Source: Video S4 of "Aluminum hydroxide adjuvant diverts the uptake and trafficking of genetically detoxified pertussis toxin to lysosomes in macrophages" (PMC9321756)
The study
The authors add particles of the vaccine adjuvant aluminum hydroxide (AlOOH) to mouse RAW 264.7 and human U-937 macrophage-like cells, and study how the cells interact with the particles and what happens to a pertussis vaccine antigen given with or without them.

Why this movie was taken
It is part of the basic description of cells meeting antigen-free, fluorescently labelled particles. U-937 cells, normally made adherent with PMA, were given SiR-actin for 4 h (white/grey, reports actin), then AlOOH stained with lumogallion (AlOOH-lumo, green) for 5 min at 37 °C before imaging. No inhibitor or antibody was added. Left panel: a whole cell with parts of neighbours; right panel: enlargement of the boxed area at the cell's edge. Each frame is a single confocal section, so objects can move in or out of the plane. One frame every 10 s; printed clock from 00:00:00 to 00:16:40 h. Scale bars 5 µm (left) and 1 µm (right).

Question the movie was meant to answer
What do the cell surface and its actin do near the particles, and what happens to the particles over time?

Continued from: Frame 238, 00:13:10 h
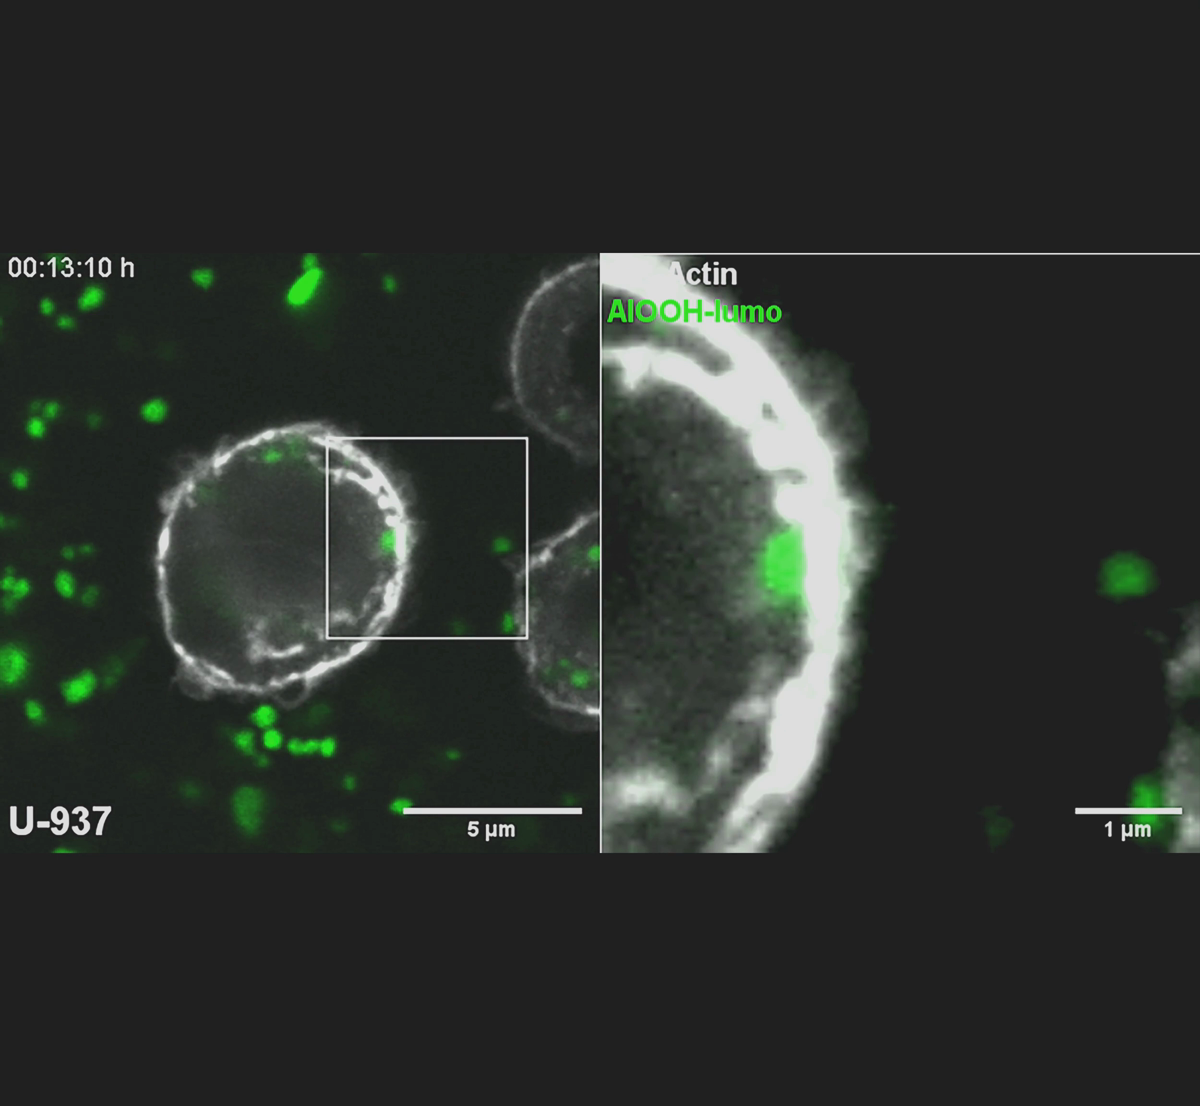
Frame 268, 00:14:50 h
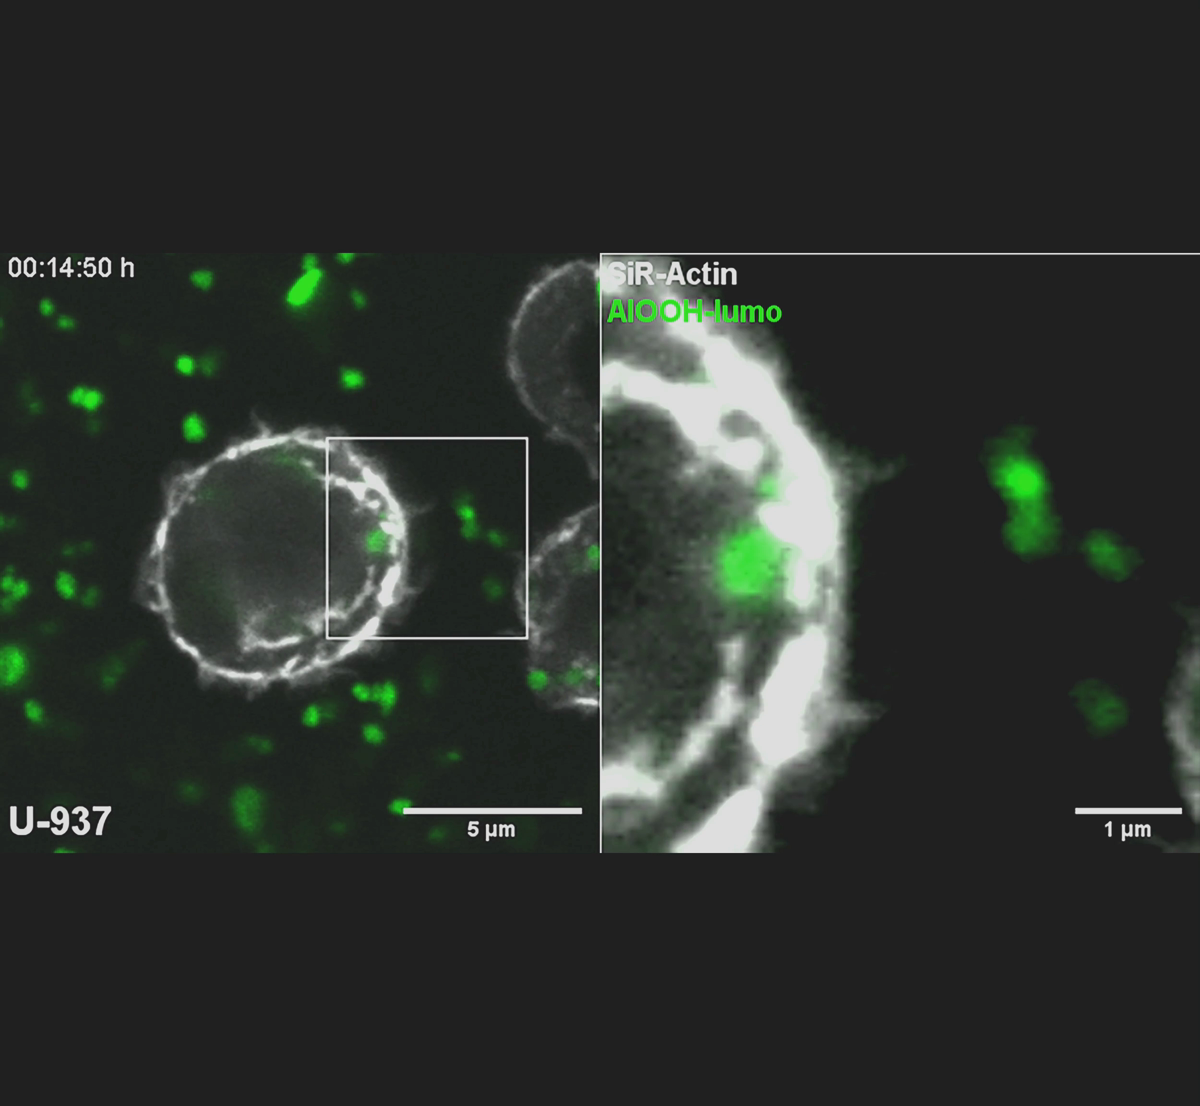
The cell continues to draw the enclosed particle inward, now slightly farther than the surface beside it moves. The particle's centre moves about 0.3 µm, mostly before 14:00, while the cortex's outer edge draws in by 0.1 to 0.2 µm, so the particle gains only 0.1 to 0.2 µm of depth. Its profile also becomes larger and rounder as the dense actin over its outer half thins, so tumbling or a change of plane may contribute. By 14:50 the cortex outside it splits into dense SiR-actin patches and a thin outer layer. The particle still abuts the inner actin, which suggests local cortical remodelling rather than sustained motor transport along microtubules.

From about 14:00 to 14:10 a small lumogallion spot persists between nearby actin layers, probably another internal particle or a fragment entering the section. Hollow bulges give way to thin spikes around much of the cell, probably a shift from blebbing toward filopodia or retraction remnants. One free particle comes within about 0.3 µm of the surface at 14:30 but is not held there by 14:50.

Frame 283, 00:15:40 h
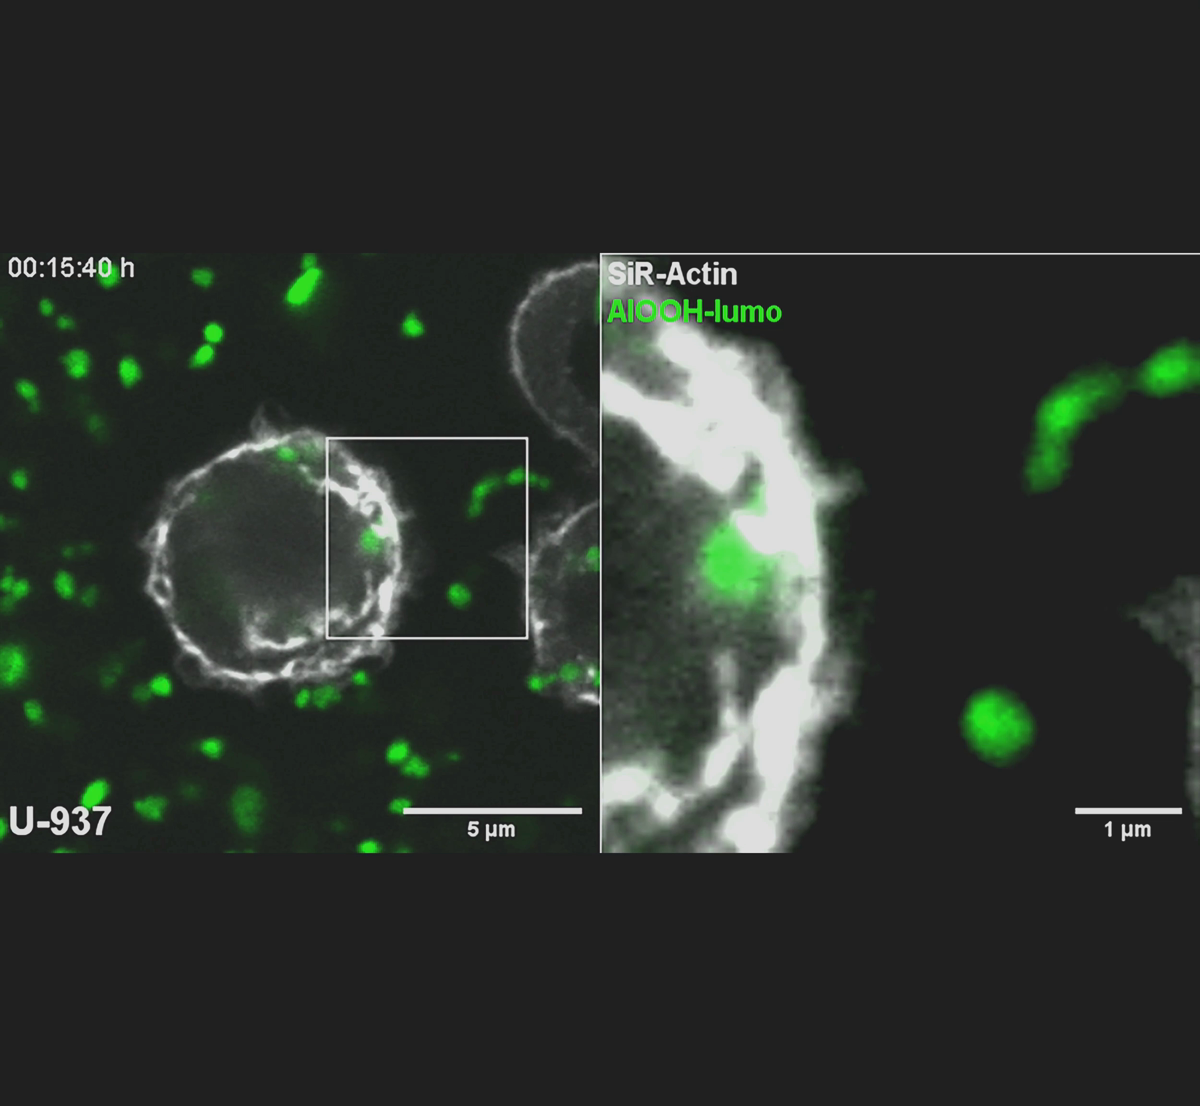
The cell now draws particle and cortex inward together, so the particle gains no further depth. The particle's centre and the outer actin edge beside it each move about 0.15 to 0.2 µm while the opposite side of the cell stays put. That suggests local contraction or slight cell movement rather than transport along microtubules. The particle still abuts a dense SiR-actin patch, so it has not visibly escaped the cortical network. The smaller lumogallion spot between the actin layers remains throughout, which favours a trapped internal particle or fragment over a free one passing by. Just behind it, the actin-edged, particle-free gap gradually narrows, consistent with a fold or vesicle collapsing or leaving the plane. Another lumogallion signal brightens inside the upper cortex from about 15:20, probably an internal particle entering the section.

At the lower edge the cell may be acquiring new material. A particle cluster, joined by a second aggregate at 15:10, comes from about 0.7 to 0.2 µm from the nearest actin as thin sheets ruffle on that side. It stays while other particles leave within a frame, so it is probably tethered, though contact is not visible.

Below the enclosed particle, the spike subsides into a low actin fringe, while the shoulder spike shortens and broadens. From 15:30 the neighbouring cell shows a pointed protrusion of about 0.5 µm. A small particle lies near it only briefly, so no capture is shown.

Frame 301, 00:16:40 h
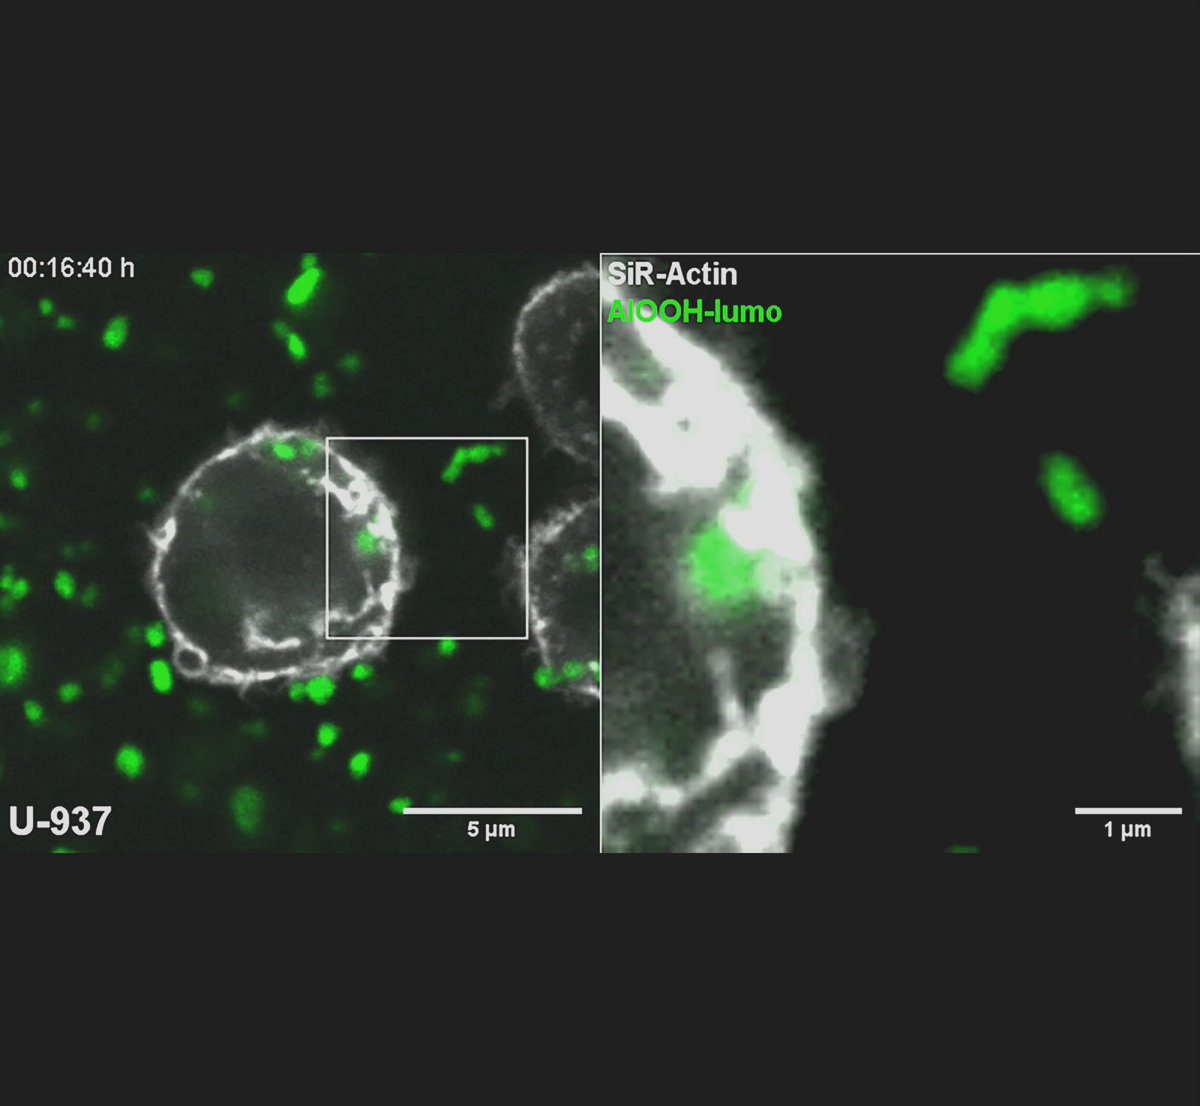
The cell ends the movie with the enclosed particle still held in its cortical actin, almost nine minutes after closure. The particle's centre shifts by only about 0.1 µm, and from about 16:10 a SiR-actin haze strengthens between it and the cortex. That could be renewed actin assembly on the phagosome or nearby cortex entering the section, but it argues against release for transport inward. The smaller lumogallion spot also stays between the actin layers.

The surface keeps cycling. The shoulder spike subsides, while the low fringe below the particle expands to about 0.4 µm outside an intact cortex and gains actin by 16:40, as earlier bleb-like bulges did. On the opposite lower side, a bulge resolves into an actin ring about 0.8 µm wide without lumogallion, probably a folded bleb or ruffle, or a forming macropinosome. The neighbour's pointed protrusion largely retracts. The cluster at the lower edge closes its remaining 0.2 µm and touches the actin fringe by about 16:30. It has kept its place beside the cell for over a minute, so it is probably bound, but nothing yet wraps it.

Overall, the movie supports capture and probable engulfment of bare AlOOH at two sites on this cell and late attachment at a third, but not delivery deep into the cell. Many other free particles pass without being held.

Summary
The U-937 cell uses its actin-supported surface to catch bare AlOOH particles and probably engulf them. At 00:00 a short actin spike points toward the roughly 0.9 µm particle. It makes contact within 10 s, then shortens as the particle nears the cortex, as if reeled in by retrograde actin flow. A second protrusion bends in, and by 01:50 the particle is flush with the surface. Binding comes well before wrapping: a one-sided lip forms around 02:30, actin sheets rise on both flanks by 05:10, and the base sinks by 06:20. An actin arm then extends past the outer face, and at 06:50 a thin arch joins it to the opposite lip and becomes continuous cortex by 07:50. Meanwhile, from 04:10 to 06:10, a longer spike lower on the cell meets a second particle and draws it into folded actin, where it is also covered by about 07:10. Actin around the first particle partly clears, with the last dense patch gone by about 10:00. That particle stays in or beside the cortex to 16:40, moving mostly with it and ending slightly deeper. The surface cycles through bleb-like bulges and spikes throughout, many away from particles.

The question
The movie answers partly. It shows clearly that actin-rich protrusions contact particles (00:00 to 01:30 and 04:10 to 06:10), that the surface rises around one (04:10 to 06:20), and that continuous actin lies outside it from about 07:50 (for example 09:20 and 13:10). Internalisation is therefore likely. Pulling is best supported by the second particle, which moves in with its shortening protrusion at about 0.7 µm per minute. One section cannot prove membrane sealing or exclude a deep pocket. The particles' later fate stays open. The first particle loses more than half its visible lumogallion between 01:50 and 04:40, before enclosure, while immobile particles hold steady, so the loss probably reflects tilt or focus. Its later signal varies with the plane and with actin lying over it, and does not report degradation. With two followed captures in one cell and no inhibitor, actin's necessity is untested.

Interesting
First, closure passed through a thin, actin-poor arch that spanned two actin-bearing lips and gained cortex afterwards. It may be the cup's leading membrane, or pressure may help push membrane across, as in the bleb-like bulges nearby. Confidence in the sequence is fair, in the mechanism low. Membrane and myosin II markers in fast volumes, with blebbistatin, would test this.

Second, the particle remained at the cortex for almost nine minutes after apparent closure, and actin haze returned after 16:10. Persistent cortical actin might delay handover to microtubules, or the pocket may still be open. I am fairly sure of the retention, but not its cause. SiR-actin could contribute, so compare low-dose LifeAct, with a membrane-impermeant quencher or dye to test sealing and a Rab5 or LAMP1 marker.

Third, capture was selective or chancy. Two particles were taken in and a cluster settled on the lower edge from about 15:10 to 16:40, yet several others came within 0.2 to 0.6 µm, or briefly touched, and left. Capture may need adhesive contact, or suit certain particle sizes or surface sites. Confidence is moderate for the misses, low for selectivity. Volume tracking of many encounters with sized or differently coated particles would test it.

